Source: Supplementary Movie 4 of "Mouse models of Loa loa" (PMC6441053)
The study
The authors test whether immunodeficient and normal mice can host different life stages of the filarial worm Loa loa, the cause of tropical eye worm, and use infected mice to study drug responses and inflammation.

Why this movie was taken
It belongs to the adult-implantation experiments. Adult worms (five females and five males), recovered from other mice 5 months after infection with infective larvae, were surgically placed under the skin of the back, behind the neck, of recipient mice. The recipient here is a BALB/c RAG2-/- mouse, which is lymphopenic but keeps the common gamma chain. It is filmed at necropsy, one month after implantation; the authors describe the field as an adult Loa worm within subcutaneous tissue. This is a single colour view of opened tissue, with no fluorescent marker or stain mentioned and black bars at the sides. No clock or scale bar is visible in the first and last frames; frame interval, playback speed and magnification are not given.

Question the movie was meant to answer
What is the state of implanted adult worms in the subcutaneous tissue of this host one month later?

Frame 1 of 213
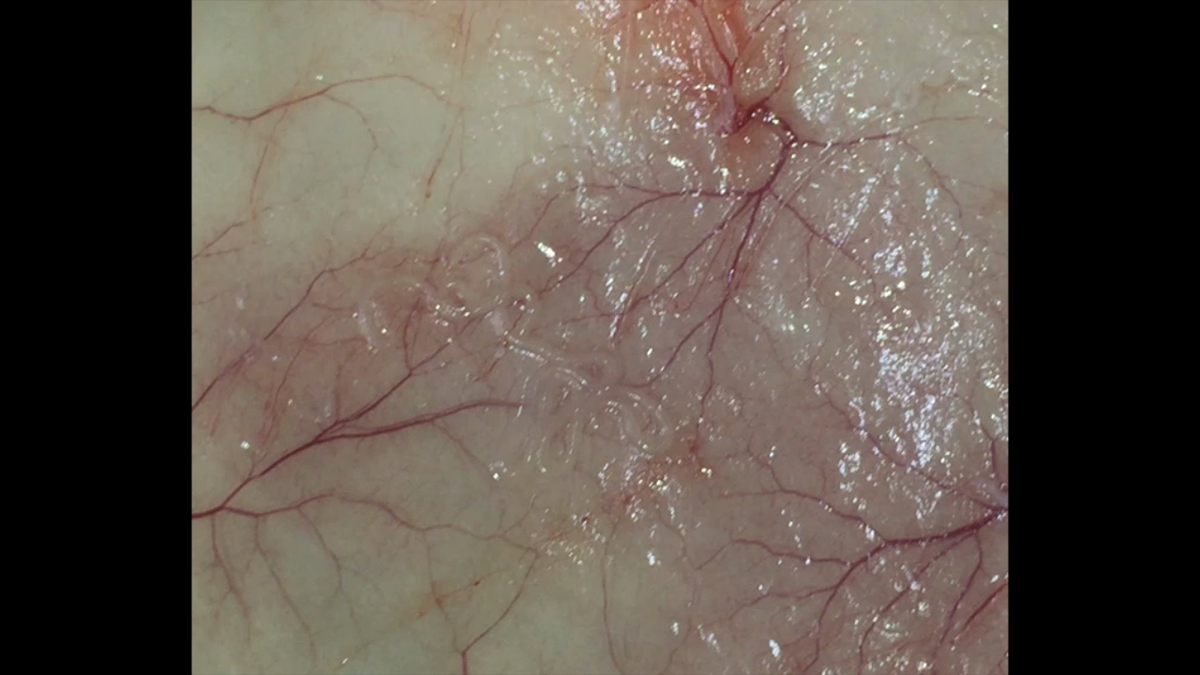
An adult Loa loa lies in the loose connective tissue under the skin, the layer this filaria normally inhabits in people. Its translucent, thread-like body winds in tight loops among the fine branches of the skin's vessels, and I can't tell whether the loops belong to one worm or several. In filarial worms generally, a flexible cuticle encloses pressurised fluid and longitudinal muscle; because there is no circular muscle, the body bends in waves instead of squeezing, and by pushing against surrounding fibres it can travel between tissue planes.

The host lacks RAG2, so it makes no mature T or B cells and cannot mount the antigen-specific responses that help eliminate filariae in normal mice. It keeps the common gamma chain, and so the cytokine signalling that supports NK and other innate lymphoid cells. The test is whether that remaining innate immunity spares transplanted adults for a month.

At this moment the worm looks intact: its outline is smooth and clear, with no obvious opaque capsule or nodule around it. Small reddish patches nearby could be local vessel congestion or bleeding from dissection, so they aren't evidence of inflammation by themselves. A still frame cannot show viability; active bending of the loops, independent of the tissue, would.

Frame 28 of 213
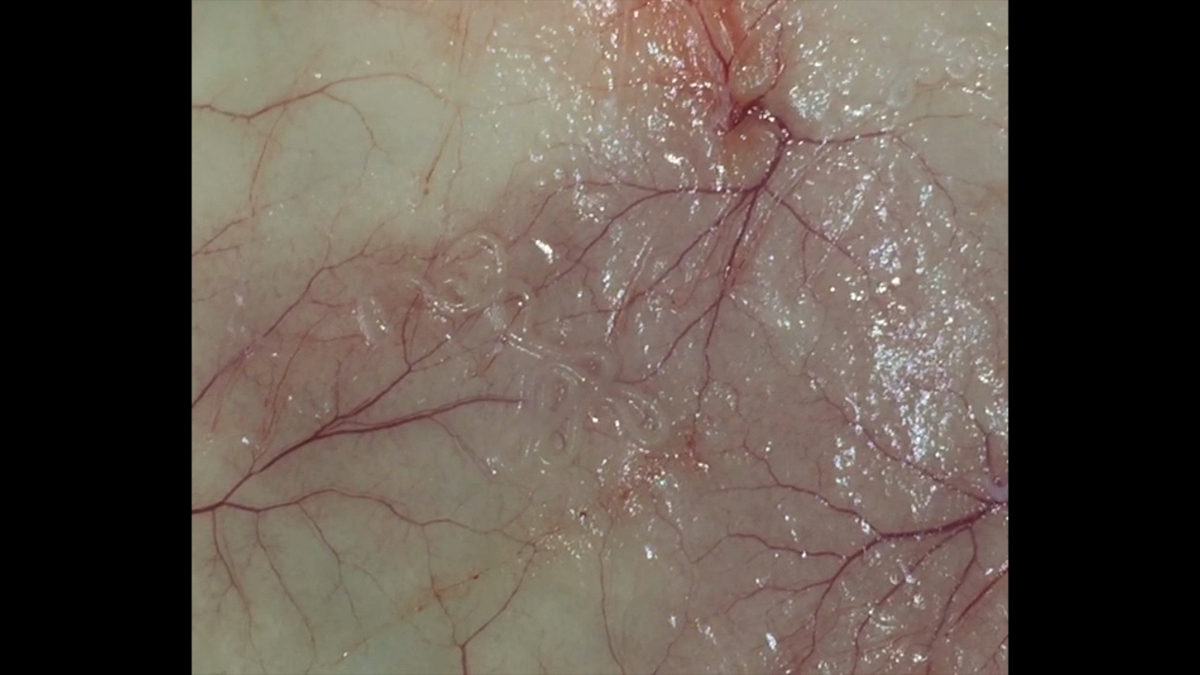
The worm is probably alive and already moving slightly. The bright edge reflections along the straighter stretch and over the lower loops rearrange, while reflections on the neighbouring host tissue hold their places relative to the vessels. A passive shift would have carried worm and tissue together, so the worm's surface is probably tilting or sliding beneath the thin membrane that covers it.

The posture itself hardly changes. The rounded loops beside the blunt end of the long vessel branch are present at both ends of the interval, and the large ring keeps nearly the same outline, with its inner limb only slightly displaced. Small local changes in longitudinal muscle tone, working against the pressurised fluid and cuticle, would be enough to produce this. If it continues and grows into real bends, it would mean nerve and muscle still work after a month in this host.

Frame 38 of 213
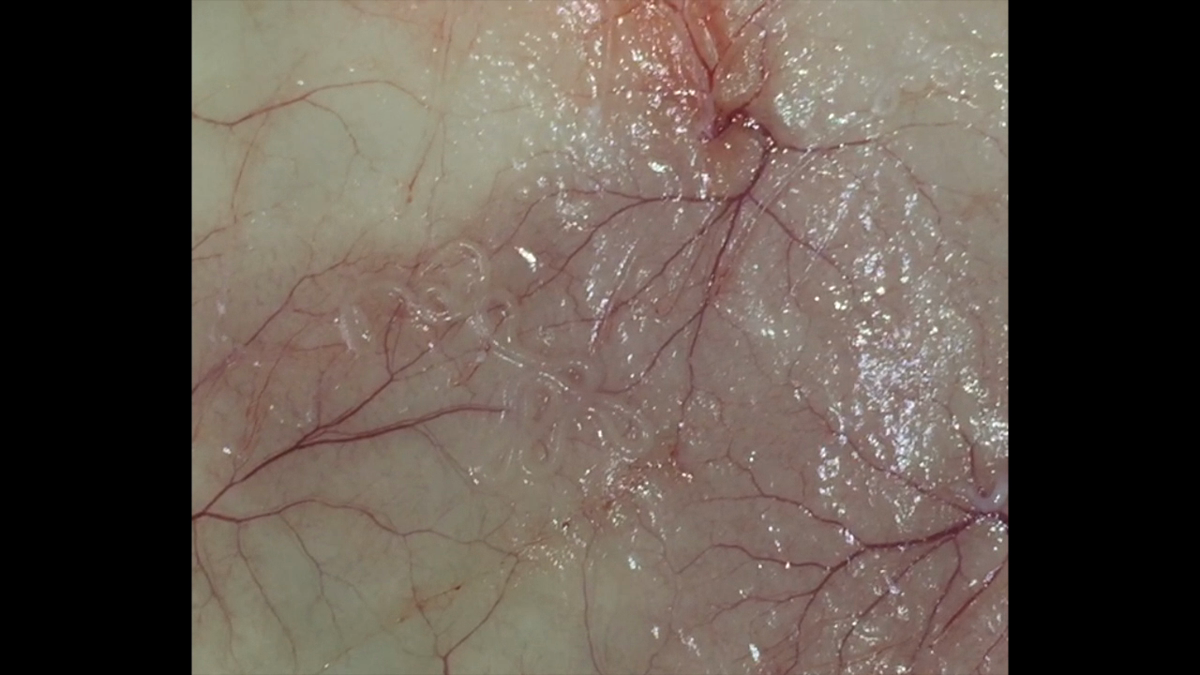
The worm keeps moving slightly on top of a larger shift of the whole field. Most of the displacement belongs to the tissue or the camera, since ring, coils and vessels travel together. Once that shared movement is discounted, the worm's outline still changes more than the vessels do: the ring's inner limb swings a little toward the fork of the vessel arcade, and the limbs of the outer lower hairpin shift slightly.

The movement is too small to show a muscle wave passing along the body. It does add modestly to the case for life, because a passive body lodged among connective tissue fibres would stay in register with the vessels around it. The outline stays clear and translucent, with no visible capsule.

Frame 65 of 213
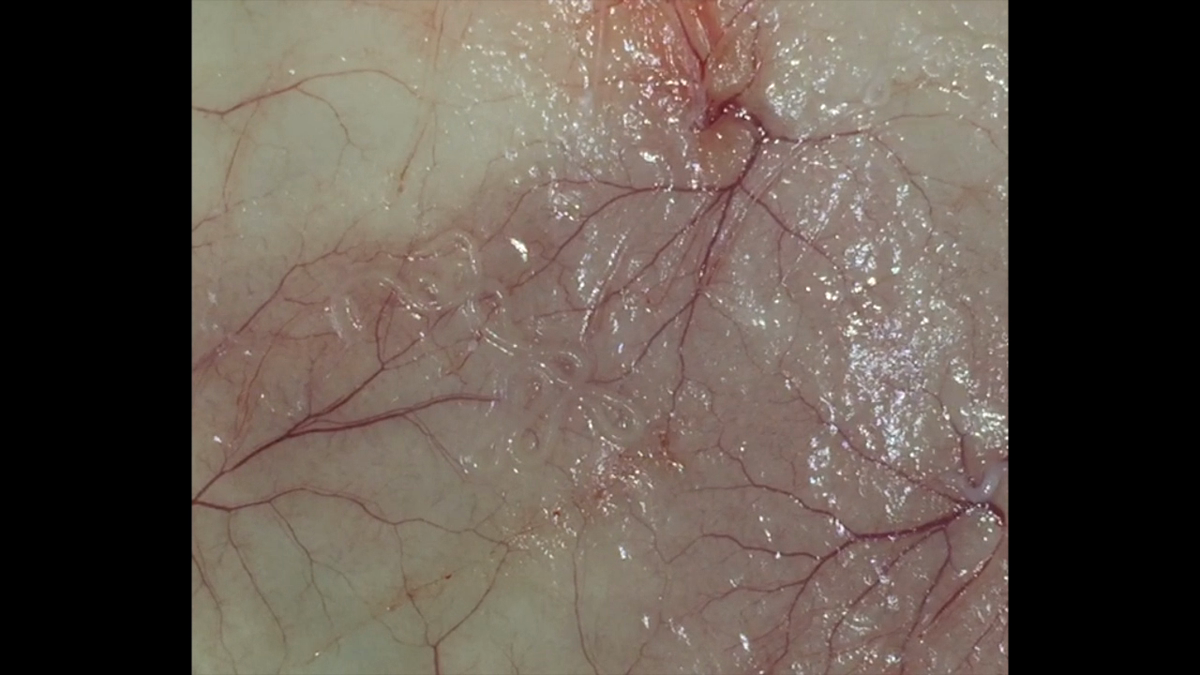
The worm is bending slowly within the tissue, and this strengthens the case that it is alive. Relative to the nearby vessels, which keep their branching pattern while the whole field drifts, the ring in the upper coil opens into a broader arch as its inner limb swings outward to lie against the vessel arcade near its fork. The strand beneath it becomes a clearer S-shaped bend. The small rounded loops of the lower cluster and the hairpin on its outer side keep their places.

The change builds up gradually with no sudden jerk, as expected if longitudinal muscle on one side shortens while the other relaxes. The ring, which had barely changed before, is therefore active, and it now moves more clearly than the lower cluster. The straighter stretch between the coils stays nearly in place against the vessels, so the worm is changing posture without clear net travel.

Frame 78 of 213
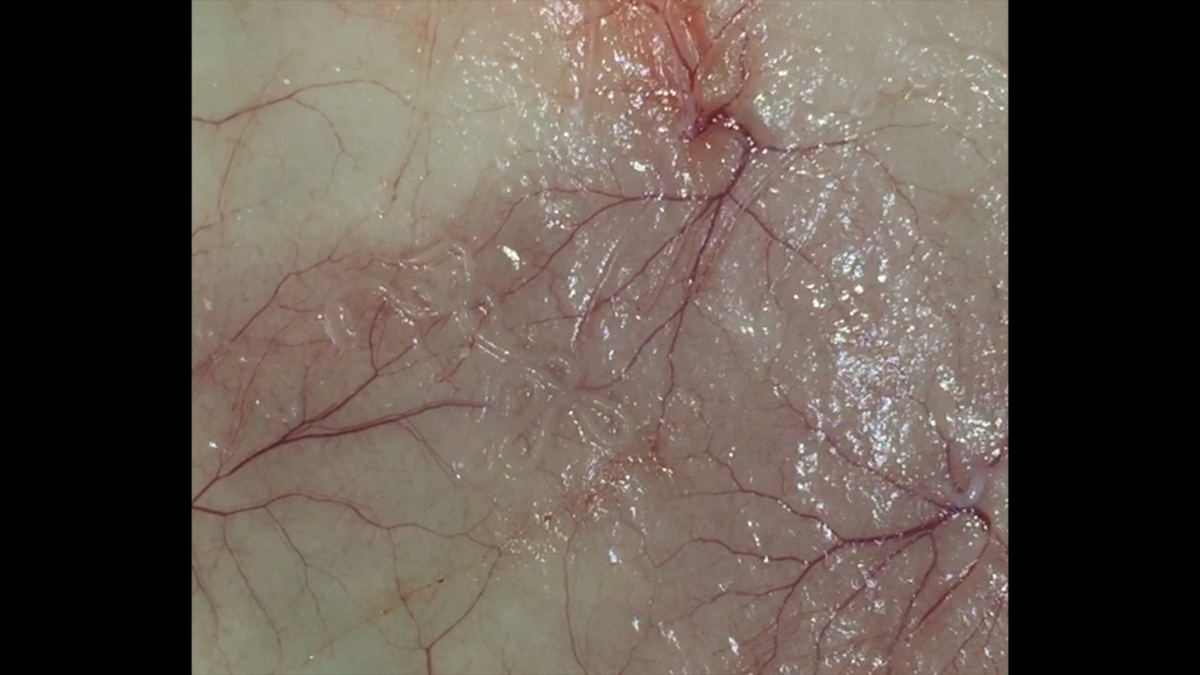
The worm keeps opening its upper coil. The limb that had swung out to the vessel arcade now straightens along it, running almost in line from the vessel fork to the top of the arch, so the former ring looks more like a shallow bow. Where this coil meets the straighter stretch, a short hook narrows toward a small ring. The S-shaped strand and the lower cluster change less. The whole field drifts, vessels included, so I count only changes of shape against them.

This fits local contraction: longitudinal muscle probably shortens along one side of the arch while tone or surrounding fibres hold the rest of the body in place. The limb has been moving the same way since it first swung outward, which is harder to explain by glare or focus than an isolated change would be. It fades where it meets the fork, so I can't tell whether it ends there or dips deeper.

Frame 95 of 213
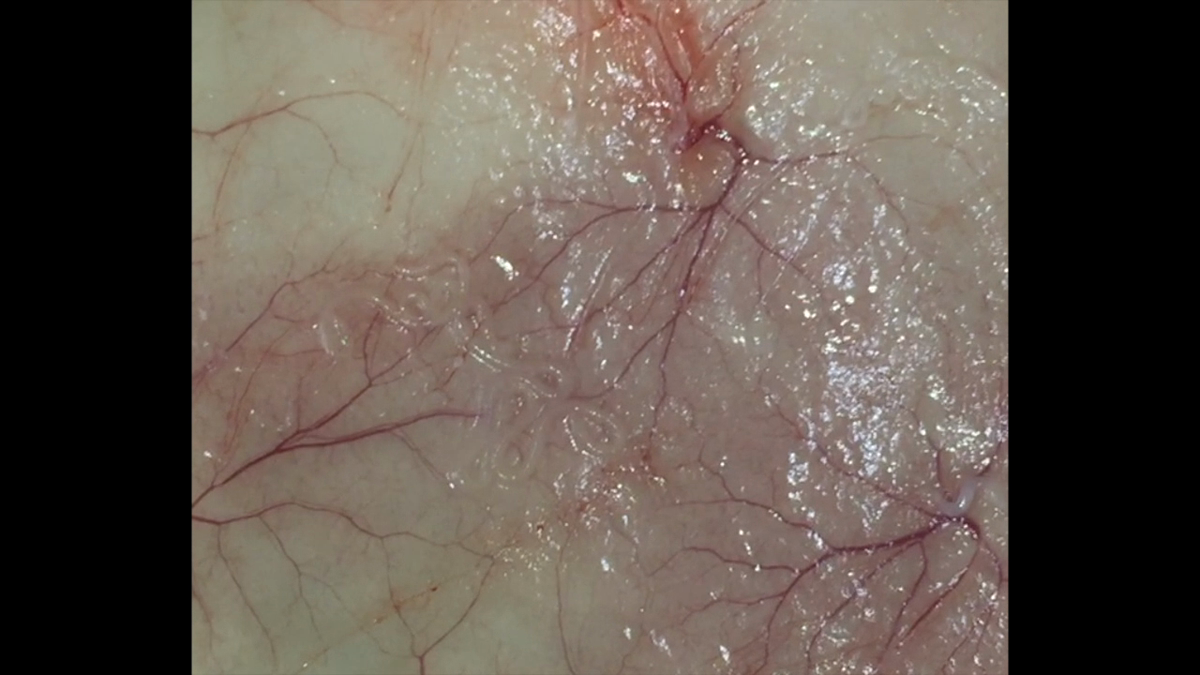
The worm is bending most strongly in its upper coil. The limb lying along the vessel arcade sags from a nearly straight line into a shallow curve of the opposite sense, so the former ring is turning into a wave. The short hook where this coil meets the straighter stretch continues to narrow. A reversal of curvature would need longitudinal muscle to shorten on what had been the outer side of the bend while the inner side relaxes.

The lower cluster changes less, and most of its displacement is shared with the blunt vessel end, so it comes from tissue or camera movement. The vessels around the arch keep their own pattern, which makes its bending good evidence that nerve and muscle still work. The coils remain translucent. The limb still fades near the vessel fork, so its end is not resolved.

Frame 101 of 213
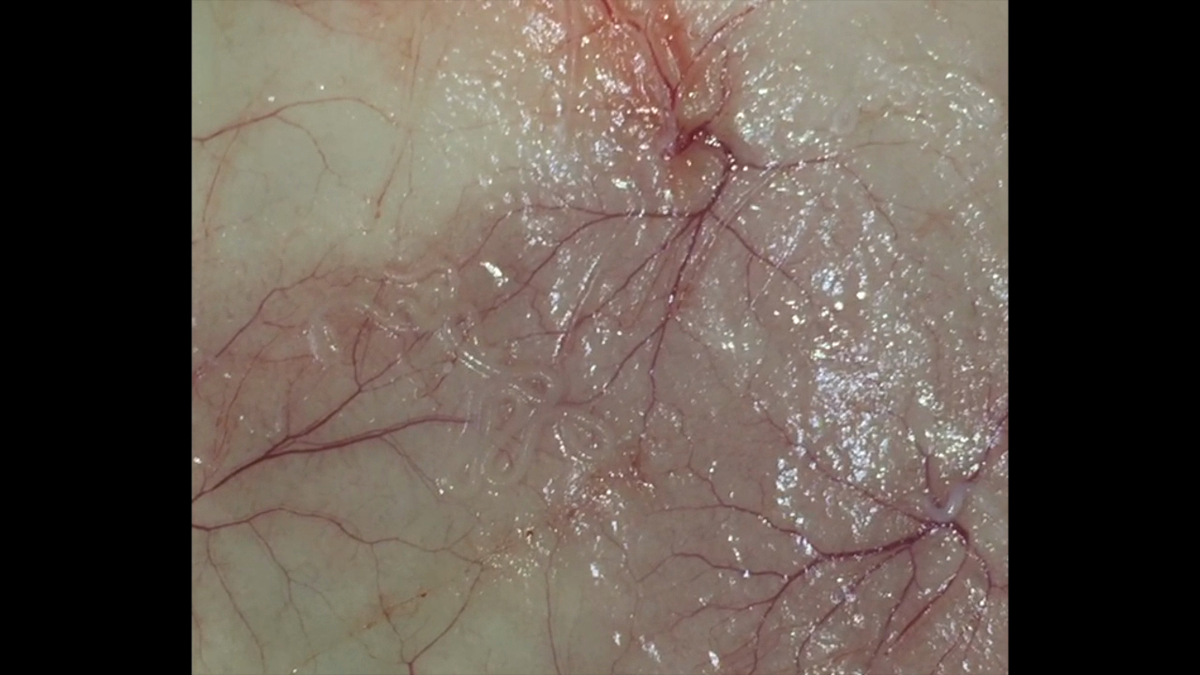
The worm continues the same bend over this short interval. The shared shift of tissue and vessels is larger than anything the worm does itself, but against the vessels the arch limb still sags a little further along the arcade, and the small hook between the upper coil and the straighter stretch keeps closing. The lower loops mostly hold their shape. The movement is slow and continuous, with no twitch or jerk, so the worm doesn't appear to be pausing.

A pale, thick, U-shaped cord beside the vessel trunk on the far side of the field keeps its shape and moves with that trunk. It could be part of another worm or a host structure; without independent movement I can't tell which.

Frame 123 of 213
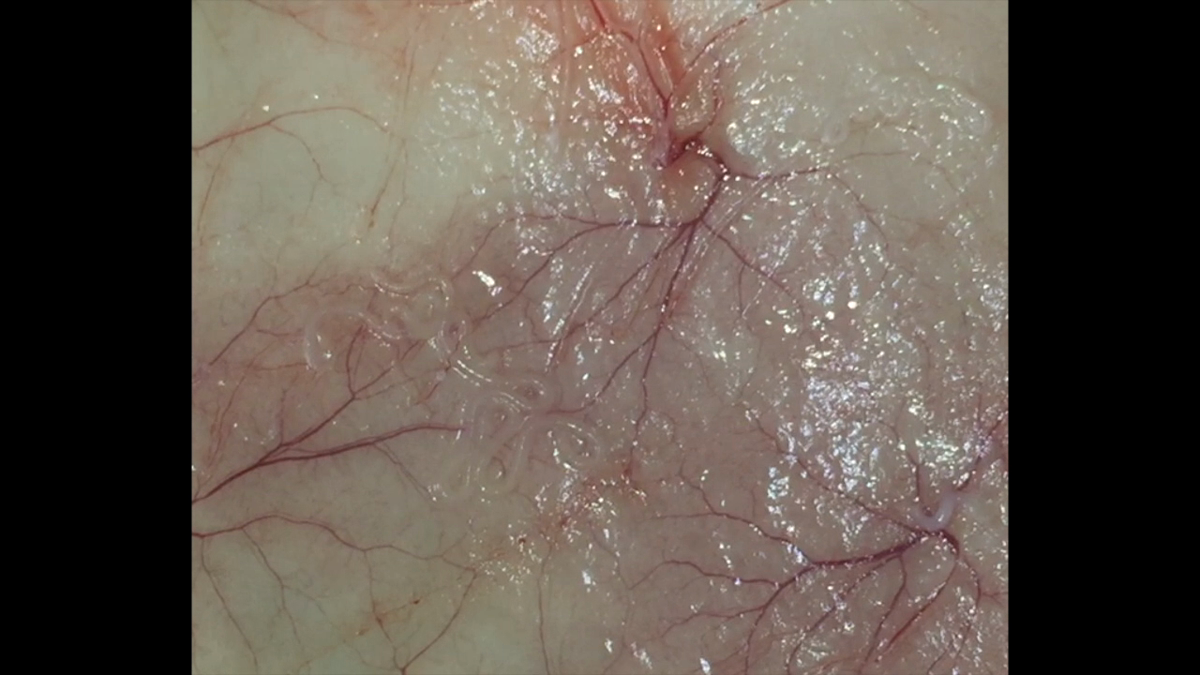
The worm is reworking its upper coil into a wave and pushing part of it outward. The limb that lay along the vessel arcade now curves past the vessel fork, so its visible end lies on the outer side of the arcade, in the paler tissue that had been free of worm. Behind it the body dips along the arcade, rises over a narrower arch and descends to the straighter stretch, where the short hook has closed into a small ring.

Unequal shortening of longitudinal muscle along the body would produce this mix of one bend reversing while others tighten. The strand fades as it enters the paler tissue, so I can't say whether this is the worm's true end advancing or a loop sliding up into view. Either way, a length of body has shifted across a fixed host vessel, which a dead worm would not do by itself. The lower loops keep their arrangement.

The pale U-shaped cord by the far vessel trunk shows no bending of its own, so its identity stays open.

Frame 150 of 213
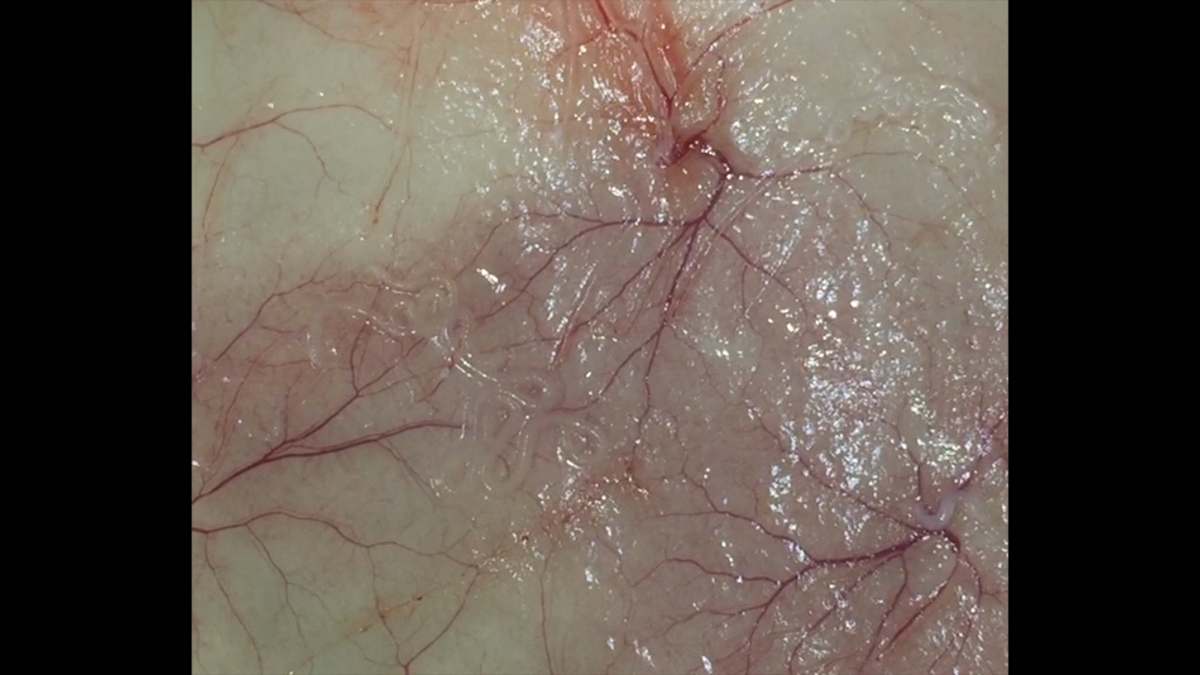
The worm extends further beyond the vessel arcade while other parts of its body straighten. The leading strand of the upper coil now reaches out past the vessel fork, by more than a body width, and the arch behind it becomes narrower. The neighbouring S-shaped strand loses its dip and runs as a nearly straight diagonal. Straightening of bends behind an advancing strand would supply the length it needs, although I can't trace one unbroken body between them.

In the lower cluster, the hairpin farthest from the straighter stretch changes character. Its outer limb and the strand leading into it form one smooth shoulder, while its inner limb thins and fades from the top down. That limb may be sinking deeper or being drawn back along its own track; a tapering end withdrawn that way would thin as this does.

The loops stay translucent without a visible capsule. The U-shaped cord by the far trunk again moves only with its vessel.

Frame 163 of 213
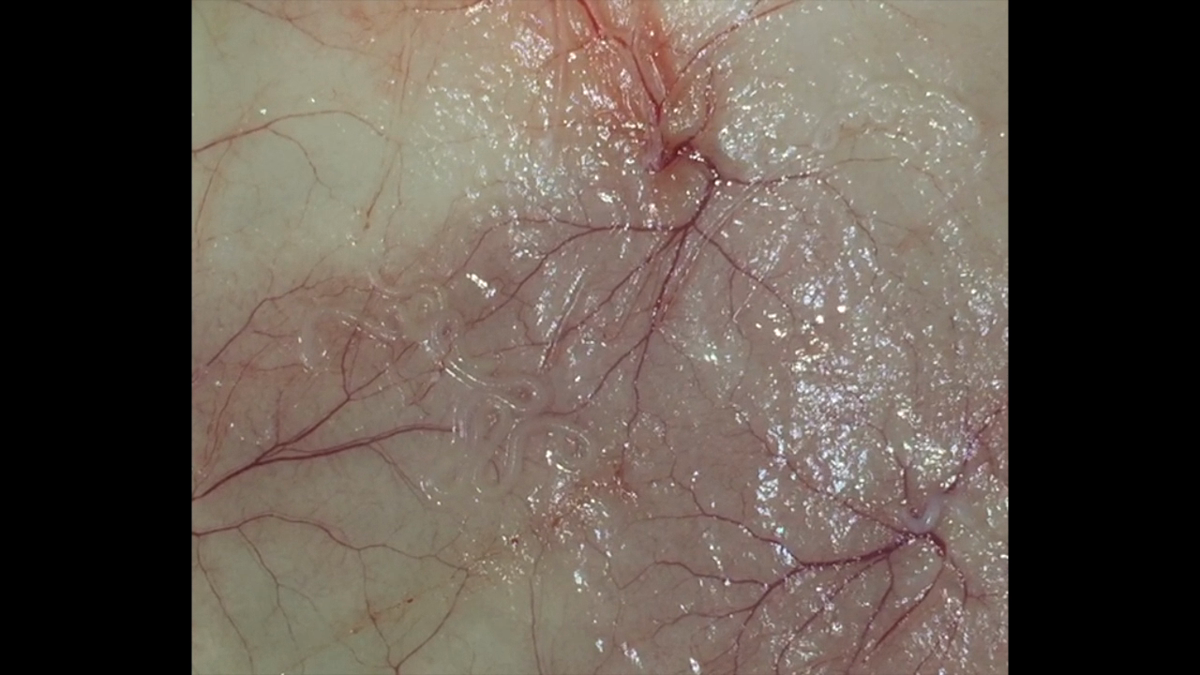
The worm's leading strand turns outward. Beyond the vessel fork it had slanted along the arcade; now it steepens and points away from it into the paler tissue. A fine host vessel beside it follows the same curve, as if pushed aside. The S-shaped strand stays straightened, and the narrow arch tightens a little more. This is steering in miniature: bending just behind the visible front redirects it, while the coils behind keep their grip among the fibres.

In the lower cluster, the inner limb of the outer hairpin has now lost its upper part, leaving a curl at its base, while the shoulder and outer limb remain clear. Withdrawal of that part along its track and sinking out of focus are both possible; the sharpness of the neighbouring limb argues against a general loss of focus.

The pale cord by the far vessel trunk keeps its U shape and its spacing to the trunk and fork. It shows no movement of its own, which counts against an active worm and leaves a host structure, such as a nerve or a sheathed vessel, or a resting worm.

